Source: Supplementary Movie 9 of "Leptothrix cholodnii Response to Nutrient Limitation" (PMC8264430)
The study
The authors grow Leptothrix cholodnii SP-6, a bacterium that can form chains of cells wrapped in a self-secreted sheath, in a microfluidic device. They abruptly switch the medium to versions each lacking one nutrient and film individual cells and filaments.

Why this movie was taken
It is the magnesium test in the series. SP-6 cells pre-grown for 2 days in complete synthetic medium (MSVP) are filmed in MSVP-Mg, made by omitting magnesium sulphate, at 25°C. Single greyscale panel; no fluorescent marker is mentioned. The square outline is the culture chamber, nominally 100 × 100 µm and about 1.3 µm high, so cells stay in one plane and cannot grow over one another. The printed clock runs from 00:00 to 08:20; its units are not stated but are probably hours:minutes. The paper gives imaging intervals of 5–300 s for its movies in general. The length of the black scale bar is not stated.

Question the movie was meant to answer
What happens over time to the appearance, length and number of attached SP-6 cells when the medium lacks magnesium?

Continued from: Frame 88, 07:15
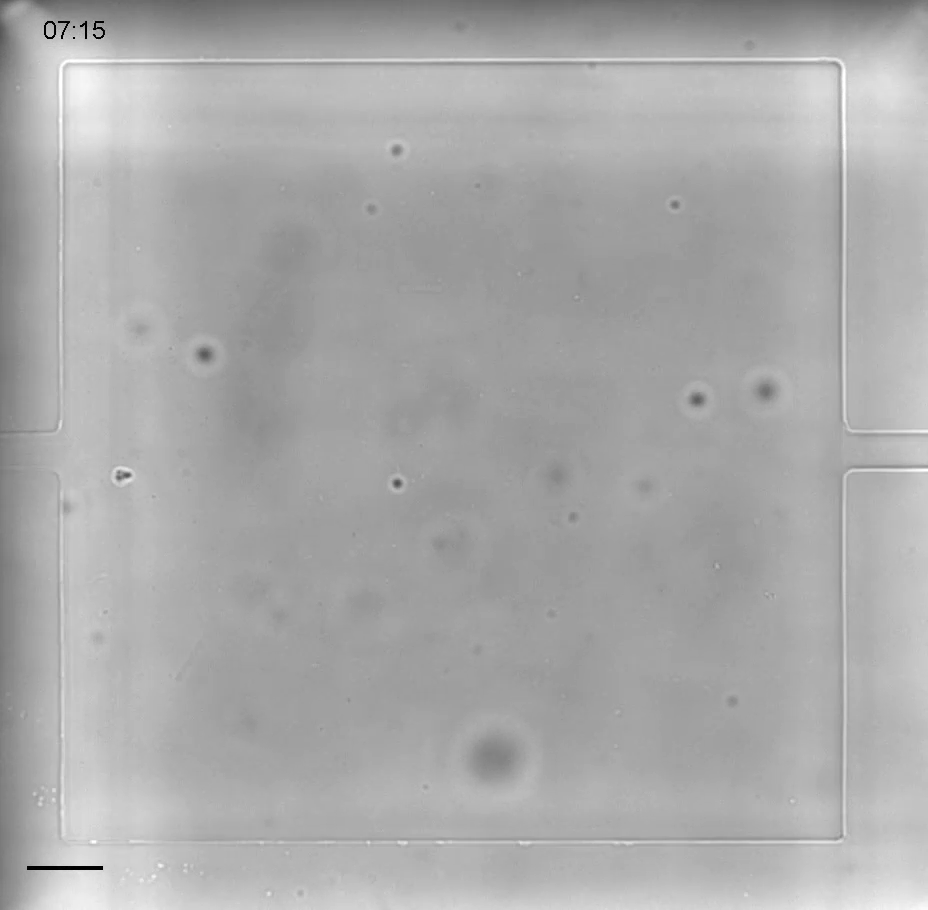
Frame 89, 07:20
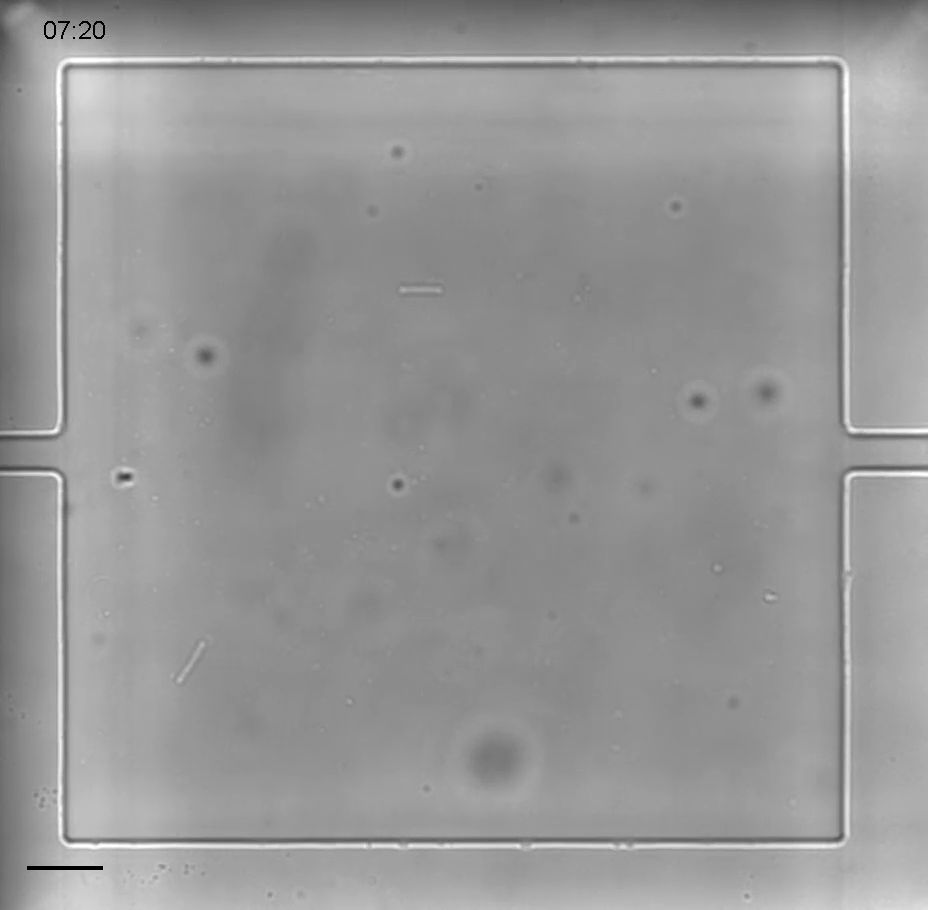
Both SP-6 rods are still attached and not growing. They reappear together at 07:20, in the same places and at the same angles as their faint 07:15 traces, while the chamber walls thicken in the same step. Their near-disappearance was therefore focus rather than detachment, and the count stays at two.

The upper rod is about 5.2 µm long and the lower about 6.0 to 6.1 µm, unchanged within error, with straight sides and no constriction, bulge or break. Each again shows a pale core and the lower has slightly brighter ends, but the early beads are still missing. Neither rod has visibly produced new wall or a daughter cell, as expected if magnesium shortage keeps protein synthesis too low for growth. Dead cells held in shape by their peptidoglycan would look the same, so this return confirms attachment but not viability.

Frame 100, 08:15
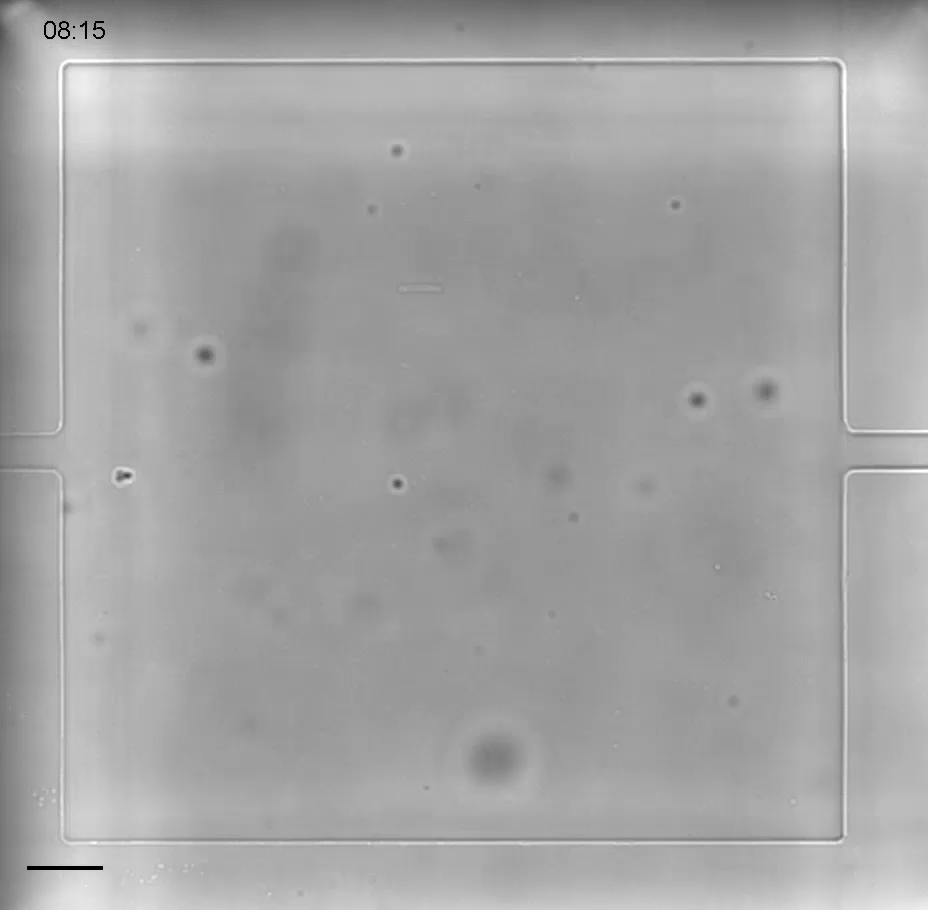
Both SP-6 rods stay attached without growing or dividing through 08:05, still about 5.2 µm (upper) and 6.0 µm (lower) long, with straight sides, fixed angles and no returning beads. If the clock reads hours and minutes, there has been no gain in length for over five hours since 02:40. Even a 20-hour doubling time should have added about 1 µm to each rod, so any remaining wall synthesis is very slow or only replaces old material. Cells in the complete-medium companion movie reach about 40 µm by this time on the clock, so the stop is not how attached SP-6 normally behaves in the device. Magnesium shortage holding back ribosomes and ATP use could explain it, as could death; with two rods in one chamber, neither is proven.

The steady contrast from 07:20 to 08:05 also shows no gradual leakage or wall digestion. At 08:15 the lower rod can't be seen and the upper is a pale outline of little-changed length, but the chamber walls thin too. Focus is again the likely cause, though the lower rod's presence is unconfirmed in this frame.

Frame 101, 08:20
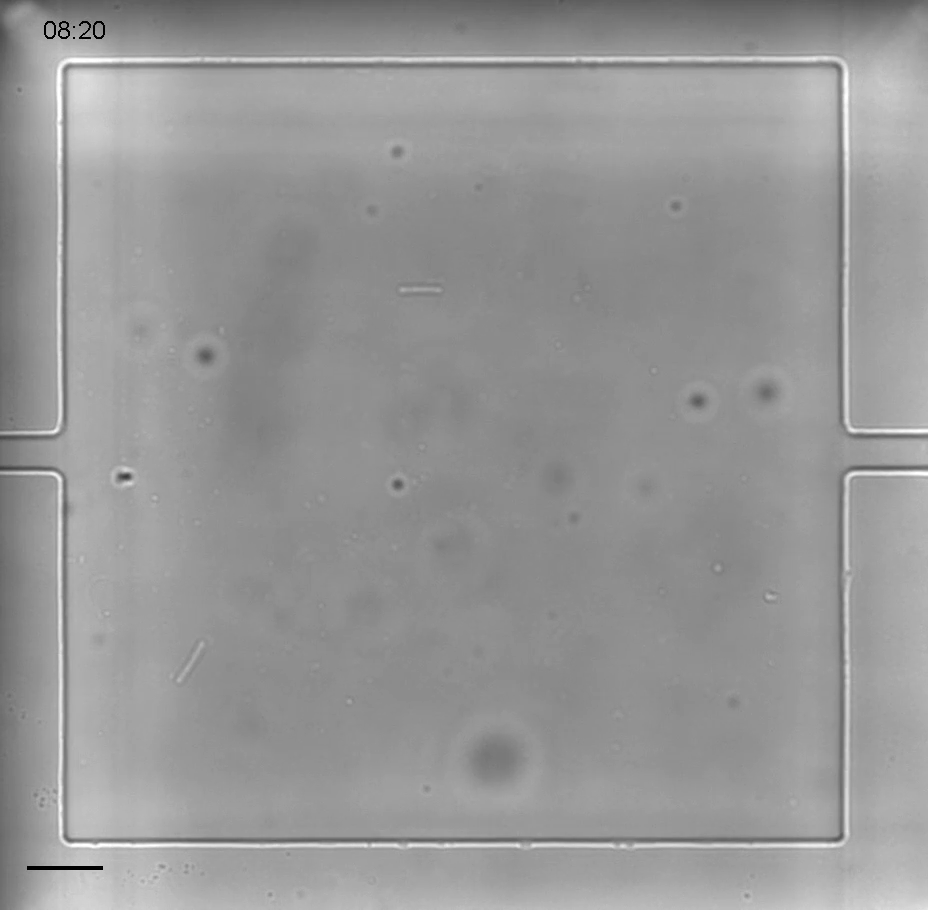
Both SP-6 rods are still attached and not growing at 08:20. The lower one returns in its old place and at its old angle as the chamber walls thicken, so it was hidden by focus at 08:15 and the count is still two.

The upper rod is about 5.2 to 5.3 µm long and the lower about 6.0 µm, against about 6.5 and 7.2 µm at the start. Without magnesium, then, neither cell visibly divided. Each lengthened by about 7% in the first hour, contracted gradually from then until 02:35, and by 02:40 had abruptly lost its beads and most of its contrast. Straight, unbroken outlines have stayed almost static since.

Stalled ribosomes and poor ATP use would explain the growth stop. The gradual contraction followed by sudden shortening probably reflects turgor falling and then the envelope failing, perhaps weakened by missing magnesium bridges, though both rods failing within five minutes leaves a shared disturbance possible. Adhesion and wall shape outlasted growth, but neither proves life. Restoring magnesium and seeing whether the rods elongate would separate dormancy from death.

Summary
*Leptothrix cholodnii* SP-6 grows by building new wall and protein, work that needs magnesium for ribosomes and ATP use. Magnesium is also known to bridge outer-membrane lipopolysaccharides. Here, two attached, beaded rods start at about 6.5 and 7.2 µm and lengthen by about 7% in the first hour. Then, instead of simply holding their length, both contract gradually, to about 6.4 and 6.9 µm at 02:35, which suggests falling turgor.

By 02:40, one frame later and in unchanged focus, both have paled, lost their beads and shortened to about 5.7 and 6.5 µm. Focus is not the cause: defocused rods at 02:10 still show bright beads, while at 03:25 they are nearly empty outlines. This fits membrane or envelope failure with loss of contents, leaving an elastic wall that relaxes to about 5.2 and 6.0 µm. The walls stay straight and attached to the last frame, at 09:55, without growth, division or recovery. The lower rod's repeated disappearances (such as 04:20) were focus effects. Lysis is the likeliest reading, but death is not tested.

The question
Without supplied magnesium, both attached rods lost their bright beads, shortened by roughly a fifth from the start and a quarter from their longest, and stayed two in number. Comparing 02:35 with 02:40 gives the timing, and 02:10 with 03:25 separates real loss from focus; 04:20 and 06:50 are out-of-focus views and should not be used alone for appearance.

The movie answers clearly for the number of attached rods, for length and for appearance. It does not count the cells inside each rod, because septa are unresolved. In the companion movie in complete medium, attached cells double about every 2.5 hours into long filaments, and rods in the companions lacking sodium, potassium, phosphorus or calcium also keep growing. That makes magnesium omission the likely reason for the stop, but with two rods in one chamber and no viability marker, neither the cause nor death is established.

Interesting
1. Both distant rods contract gradually for about an hour and then collapse within the same five minutes. Slow turgor loss could bring both envelopes to failure, or a shared change in the medium could tip cells already weakened; specks in the chamber do not move at that moment. The timing is sure, the cause is not. Film many cells with propidium iodide and a flow tracer, alongside a complete-medium control.

2. At the collapse the upper rod pulls in mainly from one end, by about 0.6 µm against 0.2 µm at the other, while the lower rod shortens about equally from both and turns some 3°. Adhesive, perhaps nanofibrils, may hold one pole of the upper rod more firmly. Confidence is low, with only two rods. Label the adhesive and apply a hyperosmotic shock, tracking both poles.

3. The beads vanish in the same five minutes, too fast for ordinary polyhydroxybutyrate use. They may be granules expelled on lysis, or optical detail that depends on dense cytoplasm. The loss is sure, their identity is not. Stain with Nile red or BODIPY, film through the change at several focal planes, and then restore magnesium to test regrowth.

